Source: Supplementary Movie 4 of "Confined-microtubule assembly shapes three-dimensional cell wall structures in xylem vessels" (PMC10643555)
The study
The authors ask what MAP70-5 and its relative MAP70-1 do in the patterning of cell wall pits in Arabidopsis metaxylem vessels, using mutant plants, live imaging, and purified proteins mixed with microtubules.

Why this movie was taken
It belongs to the in vitro single-molecule assays. There are no cells. Taxol-stabilised microtubules made from porcine brain tubulin, carrying X-rhodamine and biotin (red, epifluorescence), were immobilised on a neutravidin-coated glass chamber. Recombinant 6×His-GFP-MAP70-5 made in E. coli (green, TIRF) was then added at a low concentration, 3 nM. Single panel, two-colour overlay. The movie legend says one image every 5 s, played at 5 frames/s; the methods give 600 ms intervals unless a legend says otherwise, so the real interval is somewhat uncertain. No clock is printed. Scale bar 10 µm.

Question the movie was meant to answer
Where is the GFP-MAP70-5 signal relative to the microtubules, and how does it behave over time?

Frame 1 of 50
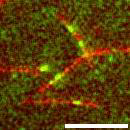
GFP-MAP70-5 is sparsely bound to stabilised microtubules, with most of the lattice bare. In developing Arabidopsis metaxylem, cortical microtubules help determine where secondary wall is laid down and where pits stay open, and MAP70 proteins are among the factors associated with that array. Here the system is reduced to tubulin lattice and one plant protein. Taxol prevents most growth and shrinkage, and biotin–neutravidin links pin the filaments to the glass, so any travel of a GFP spot along a filament should reflect MAP70-5 itself rather than tubulin turnover. With no cell extract or other plant proteins, lattice binding would need no plant partner. At 3 nM, individual binding sites can be followed to ask whether the protein stays put, slides or detaches.

At this moment about five compact GFP-MAP70-5 spots stand out: two on the upper oblique microtubule, one on the filament running below the crossing, one within the lowest filament, and one at the visible tip of the left-hand filament. The protein therefore occupies both mid-lattice and an end, whose polarity is unmarked. Fainter GFP signal off the filaments is probably protein in solution or stuck to glass, plus noise. Each spot could be a single molecule or a small oligomer; one frame cannot tell, nor show mobility.

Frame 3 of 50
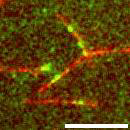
MAP70-5 is holding on to the lattice across both intervals, about 10 s if the legend's 5 s spacing is right. All five sites stay occupied, and replacement of every spot by a new arrival is unlikely with so few molecules bound, so they have probably not detached.

Most of the protein is nearly static: the two spots on the upper oblique microtubule stay where they were. The spot within the lowest microtubule is the best candidate for movement, shifting roughly half a micrometre toward that filament's nearer end in two successive small steps while the filament itself stays put. With no ATP-driven motor described here, this would more likely be thermal diffusion along the lattice than transport, but two steps in one direction cannot separate diffusion from drift or localisation error.

The tip-associated signal broadens and the spot below the crossing looks elongated, which could reflect small local movements, an extra molecule nearby, or noise.

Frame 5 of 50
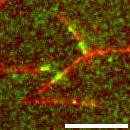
MAP70-5 remains bound at most of its sites, but the population is not behaving uniformly. On the lowest microtubule the signal now resolves into two binders. The one that had been shifting holds about 0.5 µm nearer the close end than where it began, then dims sharply, leaving faint signal slightly farther on. A second, weaker binder was already visible behind it while it was bright, and now stands out about 1 µm farther from that end. The shifting binder has therefore not visibly reversed. It may have lost one molecule of a small cluster, bleached, blinked or moved during the exposure, while its neighbour simply stayed.

On the upper oblique microtubule, the higher spot dims in place. The lower one now extends about 1 µm along the lattice toward the crossing, probably through a second molecule binding nearby or movement during exposure. The tip-associated protein and the protein below the crossing stay essentially where they were, so MAP70-5 can dwell for several frames without travelling far.

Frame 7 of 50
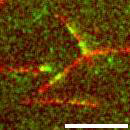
MAP70-5 keeps its long hold on most sites, and the clearest change is that its signal now reaches the crossing. The lower patch on the upper oblique microtubule stays stretched to the junction throughout this interval, so that extension was not one-frame flicker. A second molecule bound nearby, or one hopping locally, would both fit. MAP70-5 could instead be touching both filaments there, but overlap at this resolution cannot show bridging.

The higher site on that microtubule brightens again, so its earlier dimming was probably fluctuation rather than loss of protein. A GFP spot off the lattice, probably stuck to glass, also fades and returns, showing that brightness alone is a poor guide to unbinding.

On the lowest microtubule, the outer binder brightens again within one interval, about 0.3 µm nearer the close end than before it dimmed, and then holds, with the inner binder about 1.5 µm behind it. Both are lit together, so one molecule roaming between the two places is unlikely. The outer signal is probably the same binder still edging along the lattice, although replacement from solution would look alike. The tip-associated protein and the protein below the crossing remain in place.

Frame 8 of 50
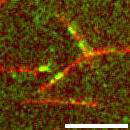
MAP70-5 stays on the oblique microtubule but loosens its hold next to the crossing. The patch that reached the junction has thinned: a compact spot remains on the oblique filament at its earlier site, and a weaker signal lies at the junction, roughly 0.8 µm toward the right-hand filament. That supports at least two binders there rather than one stretched molecule. The weaker one may have diffused across the junction, or it may have detached or bleached while another bound nearby. One interval cannot tell, and a molecule passing between filaments is only a guess.

The off-lattice GFP spot beside the right-hand filament has disappeared, but a spot off the lattice has faded and returned before, so this need not be permanent release. By contrast, the protein at the left-hand tip and below the crossing remains bright and in place, which fits longer dwell on tubulin than on glass. On the lowest microtubule, two weak signals persist near their previous positions, favouring separate weak binders over one roaming molecule.

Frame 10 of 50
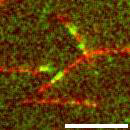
MAP70-5 keeps its hold at the main sites, while the weaker binder at the crossing shifts about. That signal sat toward the right-hand filament, then lies about 0.8 µm back at the foot of the oblique microtubule, where it stays as it dims. The brighter protein just above it hardly moves, which strengthens the case for separate binders. A weakly held molecule could be diffusing around the junction, but unbinding and a fresh arrival would look the same, so the loosening I described earlier was probably local fluctuation.

On the lowest microtubule, the inner weak signal stays put while the outer one creeps roughly 0.7 µm toward the near end over two steps. If it is the binder that was bright at the start, it has now moved about 1.5 µm along the lattice in a run of small steps. That fits diffusion, although steps mostly to one side cannot exclude a bias, and its dim frames leave room for exchange.

GFP-MAP70-5 at the left-hand tip keeps its bright core, with a fainter part extending past the visible tubulin, perhaps a dim end or protein on glass. A GFP spot also shows again off the right-hand filament, so background binding continues.

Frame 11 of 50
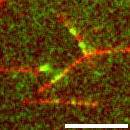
MAP70-5 stays at its main sites, with small redistributions around them. Below the crossing, its signal loses some brightness and stretches about 1 µm up the filament toward the junction, while the tubulin stays put. One molecule diffusing during the exposure or a second, weaker binder could produce this, and a single interval cannot separate them.

The faint part beyond the left-hand tip now lies in the gap toward that neighbouring filament, while the bright core holds its place. No tubulin is visible there, so this is probably protein on glass or passing through solution, blended by blur and compression; it is not evidence that MAP70-5 links the two microtubules.

At the foot of the oblique microtubule, the weak binder persists beside the brighter spot, so its earlier dimming did not lead to loss. On the lowest microtubule, the inner signal strengthens in place while the outer one stays faint where its creep had brought it, about 2.2 µm away. Two binders coexisting fits this better than one molecule moving back and forth.

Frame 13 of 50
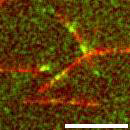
MAP70-5 shifts slightly along the oblique microtubule without letting go. The lower molecule or small cluster first stays put while the weak signal at the filament's foot drops out. In the next interval its brightest part lies about 0.6 µm closer to the crossing. The higher one ends roughly 0.4 µm the other way. Opposite displacements on one filament argue against transport with a single polarity and fit short-range diffusion. However, the lower shift could also come from the weak binder returning and blending with its neighbour, and both are near the localisation limit.

Below the crossing, the stretched signal contracts to a compact core with a weaker tail up the lattice, so the earlier stretch was brief. The signal in the gap beside the left-hand tip has gone while the tip core stays, supporting background rather than a link between filaments.

Protein on the lowest microtubule remains weak and flickering. A GFP spot off the lattice, below the right-hand filament, holds still throughout, so persistence alone does not prove tubulin binding.

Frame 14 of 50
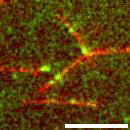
MAP70-5 keeps all its main sites, and its small movements along the lattice still show no common direction. On the oblique microtubule, the higher spot dims and shrinks while its centre shifts less than 0.2 µm, within localisation error, so most of its earlier displacement away from the crossing remains. The lower signal lies about 0.3 µm still closer to the crossing. A short diffusive step would fit, but so would a foot binder becoming brighter beside its neighbour, pulling the blended centre toward the junction.

Below the crossing, the bright core holds its position and strengthens while the weak tail toward the junction disappears. A separate faint signal is now clearer about 1.3 µm down the filament, away from the junction. A weak binder could have slid past the core, but loss of one molecule and binding of another is at least as likely.

The left-hand tip stays occupied. The off-lattice GFP spot below the right-hand filament has largely gone, probably through release from glass or bleaching.

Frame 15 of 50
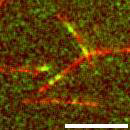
MAP70-5 now occupies two distinct sites on the filament below the crossing. The core stays in place, though somewhat dimmer, while the faint signal about 1.4 µm farther from the junction holds its position and brightens to nearly match it. Two discrete, stationary signals favour separate binders over one stretched or sliding molecule. The brighter outer site could reflect another arrival from solution, a molecule passing from the core, or tighter residence of the weak binder; one interval cannot tell these apart.

On the oblique microtubule, the higher signal regains strength, so its latest dimming was not loss of protein. Its core shifts only about 0.2 µm, within localisation error, but a weaker tail now extends about 1 µm along the lattice away from the crossing, consistent with a nearby binder or brief local diffusion. The lower molecule and the left-hand tip hold. On the lowest microtubule, the inner binder dims but is still distinct near its place, as it has been in most frames so far, so this is a weak resident rather than a short-lived attachment.

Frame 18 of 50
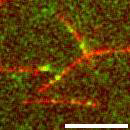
MAP70-5 shifts its signal between neighbouring sites on the oblique microtubule while staying bound. The lower signal is first brightest at the filament's foot, with a fainter signal just above, then ends brightest about 1 µm farther from the crossing, with a weaker remnant at the foot. Both places are lit at the start and at the end, so dimming, bleaching or loss of a foot binder beside a stationary neighbour fits better than a slide, although a molecule moving between them in the middle interval is not excluded. The higher molecule or cluster dims but keeps its site.

Below the crossing, the core stays bright while the outer site weakens within one interval and remains weak, so the strong double occupancy I described was brief. Unbinding or bleaching of one molecule there is plausible.

On the lowest microtubule, a spot becomes clear roughly 1 µm from the nearer end while the inner signal persists. Faint signal has lain within about 0.3 µm of this place in several earlier frames, where the outer binder had crept, so that binder has probably brightened again rather than a new one landed. The left-hand tip stays occupied, showing long dwell beside faster fluctuation.

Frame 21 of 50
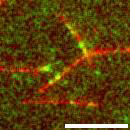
MAP70-5 is holding at its main sites, and its changes look more like weak binders brightening and dimming around fixed positions than molecules travelling. On the oblique microtubule, the brighter lower signal barely moves, while the weaker one about 1 µm away at the filament's foot strengthens and lasts through the following frames, so two binders sit side by side here.

The higher signal lengthens, briefly resolves into two peaks about 1 µm apart, then dims with both still faintly visible, so it probably contains at least two molecules or clusters. Below the crossing, the outer site strengthens again close to its old position beside the core. Repeated occupancy there could mean a favoured patch of lattice, or one molecule that never left and only flickered.

On the lowest microtubule, the spot near the end weakens while the inner one stays. The left-hand tip remains occupied.

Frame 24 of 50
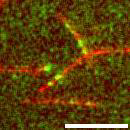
MAP70-5 is still bound at its established sites, now with a clearer second binder at the foot of the oblique microtubule. The foot signal, weak before, ends as a compact spot about 1.4 µm from its brighter neighbour. Both stay near their places even when the neighbour's signal briefly stretches toward the foot, supporting separate molecules or clusters. The stretch could be short-range diffusion during exposure or a brief extra binder. Their final displacements, roughly 0.3–0.4 µm, are too small to call travel.

Below the crossing, the outer binder weakens and then brightens about 0.3 µm farther from the core than before, while the core stays fixed. Their spacing, a little over 1 µm early on, is now about 1.6 µm. A flickering resident that creeps along the lattice fits this better than repeated binding at one favoured patch. On the lowest microtubule, the inner signal fades as a weak spot appears about 2.5 µm farther from the near end, then returns at its old site. Separate weak binders, or noise, explain that better than a long slide out and back. The protein at the left-hand tip contracts to a compact core without leaving.

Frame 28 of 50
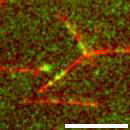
MAP70-5 loosens or redistributes at one of its steadiest sites while its other main sites stay occupied. On the oblique microtubule, the lower signal stays bright for three intervals while edging about 0.5 µm back toward the crossing, then weakens in the last into a thin streak about 1.5 µm long that reaches the crossing. Loss or bleaching of one molecule from a small cluster would fit, as would diffusion during the exposure or two neighbours of similar brightness, and one frame cannot show whether the loss lasts. The foot signal fades and then returns near the same place, so the compact second binder I described was not steadily bright.

Below the crossing, the core holds through three intervals, then extends about 1 µm toward the junction, much as it did earlier, while the outer site dims and recovers in place. This recurrence suggests that MAP70-5 repeatedly explores or rebinds nearby lattice. The left-hand tip stays occupied, whereas signals on the lowest microtubule flicker and end weak. An off-lattice spot also recurs at one place, so repeated occupancy alone does not prove a special tubulin site.

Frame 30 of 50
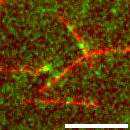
MAP70-5 regains a compact, bright signal at the lower site on the oblique microtubule, so the loosening in my last note was temporary. The streak first brightens at its upper part, then resolves into a strong spot near the old site and a weaker one about 1 µm away at the filament's foot. Lasting loss or bleaching is now less likely. Brief diffusion or fluctuating signal from two nearby binders fits better, although rebinding from solution remains possible.

Below the crossing, the protein does the reverse: its extended signal contracts into a bright core, then dims sharply in place within one interval, while the weak outer site persists. Partial detachment or bleaching of a small cluster is possible, but earlier recoveries here argue for caution. Faint signal beside this core, facing the left-hand tip, lies off visible tubulin and does not show bridging.

The left-hand tip remains occupied, and the higher oblique signal becomes compact again. The off-lattice spot below the right-hand filament also persists.

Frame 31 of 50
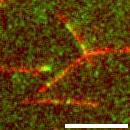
MAP70-5 again loses its compact, bright signal at the lower site on the oblique microtubule, one interval after regaining it. The protein now gives a thin, dimmer streak reaching the crossing, much like the state two intervals before it recovered. Its brightest part moves only about 0.2 µm, so this is not travel. Repeated switching between these two states favours fluctuating occupancy by nearby binders, or brief local diffusion, over permanent loss, though GFP blinking could contribute.

Below the crossing, the dimmed core does not recover in this interval. What remains is a weak patch spread over about 1.5 µm, brightest roughly 1 µm nearer the junction, where the signal has stretched before; the outer site stays put. A short diffusive step would fit, as would loss of the core molecule beside another weak binder.

On the lowest microtubule, the inner binder holds as a weak spot shows about 2 µm away, farther from the near end. Faint signal has appeared there in many earlier frames, so this is more likely a weak recurring binder than a first arrival. The higher oblique site lengthens slightly, and the left-hand tip remains the most constantly occupied.

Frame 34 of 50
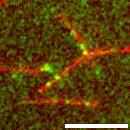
MAP70-5 regains its bright core below the crossing within one interval and holds it there for the rest, close to the old site. A short step back, rebinding at the same place, or recovery from GFP blinking could explain it. The outer binder persists about 1.7 µm away, whereas they began little more than 1 µm apart. The core has kept its place, so the outer protein has probably crept outward in small steps.

On the oblique microtubule, the lower streak first becomes compact, then ends as two spots about 1.1 µm apart, the second at the junction, supporting two neighbouring binders over one stretched molecule. The higher signal does the opposite: it becomes compact, nearly disappears, then returns weakly about 0.6 µm closer to the crossing, where the second of its two peaks lay earlier. Separate neighbours, one dimming as the other shows, fit that well.

On the lowest microtubule, a spot brightens roughly 1.5 µm from the near end, where weak signal has sat before, so it is probably the outer resident rather than an arrival. The inner binder persists but now lies about 0.7 µm farther from that end than ten frames ago, leaving the pair about 3.2 µm apart. The left-hand tip's signal spreads again into the tubulin-free gap, which still does not show bridging.

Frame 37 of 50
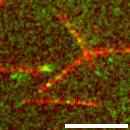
MAP70-5 leaves or dims at the crossing while the neighbouring signal shifts along the oblique microtubule without dropping out. The foot binder weakens over successive intervals and is no longer distinct at the end. The lower signal first spreads and dims, then becomes compact again about 1 µm farther from the crossing, with positions in between along the way. That makes it one of the better candidates for short diffusion along the lattice, but the signal is weak midway, so exchange between nearby binders remains possible. The higher site stays weak and spread over two patches.

Below the crossing, the core stays bright for one interval, then fades into a short, dim streak near its place. The outer site does the reverse, dimming at once and returning at nearly the same position, which fits independent binders better than a molecule passing between them.

On the lowest microtubule, the outer binder dims within one interval but does not clearly leave. Faint signal in the next two frames lies progressively nearer the inner binder, by roughly 0.3 and then 0.6 µm, though the last is close to noise. A diffusing molecule blurred or blinking would fit, as would loss beside a weak neighbour. The inner binder holds throughout, and the left-hand tip remains occupied.

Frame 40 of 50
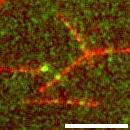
MAP70-5 lands briefly at the crossing and continues inward on the lowest microtubule. At the junction, its signal rises over two intervals to a compact spot, then is gone in the next; this short stay fits weak binding and release, although bleaching or blinking could end it too. Overlap there still does not show bridging.

On the lowest microtubule, the outer binder brightens within one interval about 2.4 µm from the inner one, which stays put, and then shifts roughly 0.4 µm closer. Its faint signal had already been closing on the inner binder, so movement along the lattice, about 0.9 µm in six intervals, explains this better than a fresh landing, though its dim frames leave exchange possible.

Below the crossing, the core brightens again at its old site while the outer binder fades. Both sites are visible midway, with no peak travelling between them, favouring separate binders despite the opposite changes.

On the oblique microtubule, the shifting lower spot is last seen about 0.4 µm farther from the crossing, which adds a little to the case for a slide, and is then lost among weak patches as a spot shows again near the old lower site. The left-hand tip contracts to a bright core, edges about 0.3 µm back from the filament's end, and stays occupied.

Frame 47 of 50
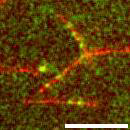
MAP70-5 keeps a lasting pair on the lowest microtubule while other lattice sites keep flickering. The outer binder that moved inward stays in every frame shown, roughly 35 s by the legend's timing, brightening overall and ending about 0.4 µm closer to the inner binder. Its advance has therefore slowed to small steps. The two stay resolved as their relative brightness changes, so nothing yet shows them merging.

At the crossing, MAP70-5 reappears as a bright spot for a single frame, another brief visit or a blink. Below it, the core holds through the first few intervals, then dims. The outer binder returns at once, ending about 0.3 µm farther out and more than 2 µm from the core, so its slow creep away continues as an independent molecule.

On the oblique microtubule, the middle site brightens, fades, and ends as one of three spots, all near patches already faintly occupied. Rebinding or fluctuating residents fit better than sliding. The left-hand tip stays occupied throughout, its compact signal settling roughly 0.3 µm farther back along the filament, and its faint signal in the gap still shows no bridge.

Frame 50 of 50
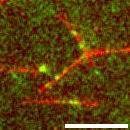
MAP70-5 brings its pair on the lowest microtubule together. The outer binder closes on the inner one, their spacing falling from about 1.5 to 1 µm before they end as one elongated, unresolved patch. Stepwise narrowing makes this one of the better examples of short-range lattice diffusion, completing an inward shift of about 2 µm by the outer binder, although close neighbours or loss and rebinding could look the same. It does not show that they bind each other.

On the oblique microtubule, the highest spot fades within one interval and does not return as a distinct spot, while the middle one stays and the lowest dims, then recovers in place. Below the crossing, the core stays compact as the outer binder weakens. The left-hand tip remains occupied to the end.

Overall, MAP70-5 binds this lattice without plant partners, combining long dwell with flicker and slow movement along the filament. The farthest shift went toward the filament's end early on and back again later, so no lasting single direction of travel appears.

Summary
GFP-MAP70-5 binds sparsely to taxol-stabilised microtubules without any other plant protein. The tubulin picture keeps its position and brightness almost perfectly, so it may be a single still image and cannot by itself prove that the filaments stayed put. The core below the crossing does not shift either, which argues against stage drift. Changes in GFP therefore reflect MAP70-5 binding, unbinding, movement, or GFP blinking and bleaching. By the legend's 5 s spacing, the movie lasts about 245 s (about 29 s if the interval was 600 ms).

At the start, five main spots occupied mid-lattice sites and one visible tip. The tip stayed occupied in every frame, although its centre wandered by about 0.8 µm. On the lowest microtubule two binders separated and came back together: the outer one moved about 1.7 µm toward the filament's near end by about 55 s, stayed near there, often dim, until about 165 s, then returned about 2 µm to meet the inner one at 245 s. Below the crossing, the core kept its place while its outer neighbour crept about 1 µm away. The oblique sites and that core lost roughly 30–50% of their signal over the movie, while the lowest filament did not; bleaching and net detachment both remain possible.

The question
The movie answers this partly. Location is fairly clear: the brightest MAP70-5 signals lie on microtubules, at discrete lattice sites and one tip (frames 1, 10, 18, 31 and 50), although weaker spots also recur on bare glass. As for behaviour, long site occupancy is well supported at the tip and at the core below the crossing, which dropped out only briefly (frames 30–31). Slow movement along the lattice is well supported on the lowest microtubule (frames 1–12 and 33–50) and suggested on the oblique one (frames 34–38). It reversed, which fits diffusion and not lasting transport. The outer binder's mean squared shift, about 0.03 µm² per frame and 0.2 µm² over four, would mean roughly 0.003–0.005 µm²/s at 5 s spacing, or about eight times more at 600 ms. Its dim frames leave exchange possible. Landing is less secure: brief signals at the crossing (frames 39 and 41) could be binding or blinking. One field and an uncertain interval prevent firm dwell times or general rates.

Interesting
1. MAP70-5 stays at one microtubule tip throughout, while other visible ends are mostly bare. The tubulin under it lies slightly off the filament's axis, so the end may be bent, damaged or a separate short piece. EB1 binds opened, structurally disrupted microtubules far more than intact ones (PMC6742484), and SSNA1 collects at lattice damage (PMC8798045), so MAP70-5 might do likewise, or be an aggregate touching glass. Confidence is low for end preference. Test many polarity-marked ends, intact and deliberately damaged.

2. MAP70-5 molecules near each other behave differently: the core below the crossing is fixed while its neighbour creeps away by about 1 µm, and the pair on the lowest filament parts and rejoins. The core could be a cluster, or sit on a lattice defect, whereas single molecules diffuse. Confidence is high that the neighbouring signals move independently, low for the cause. Count bleaching steps per spot and ask whether brighter ones move less, with faster imaging to follow dim frames.

3. MAP70-5 leaves the right-hand filament nearly bare despite its strong tubulin signal, suggesting microtubules differ in affinity. Alternatively, that filament may sit above the TIRF field, where epifluorescence still shows it. Confidence is moderate for the difference, low for cause. Image tubulin in TIRF and raise the MAP70-5 concentration.

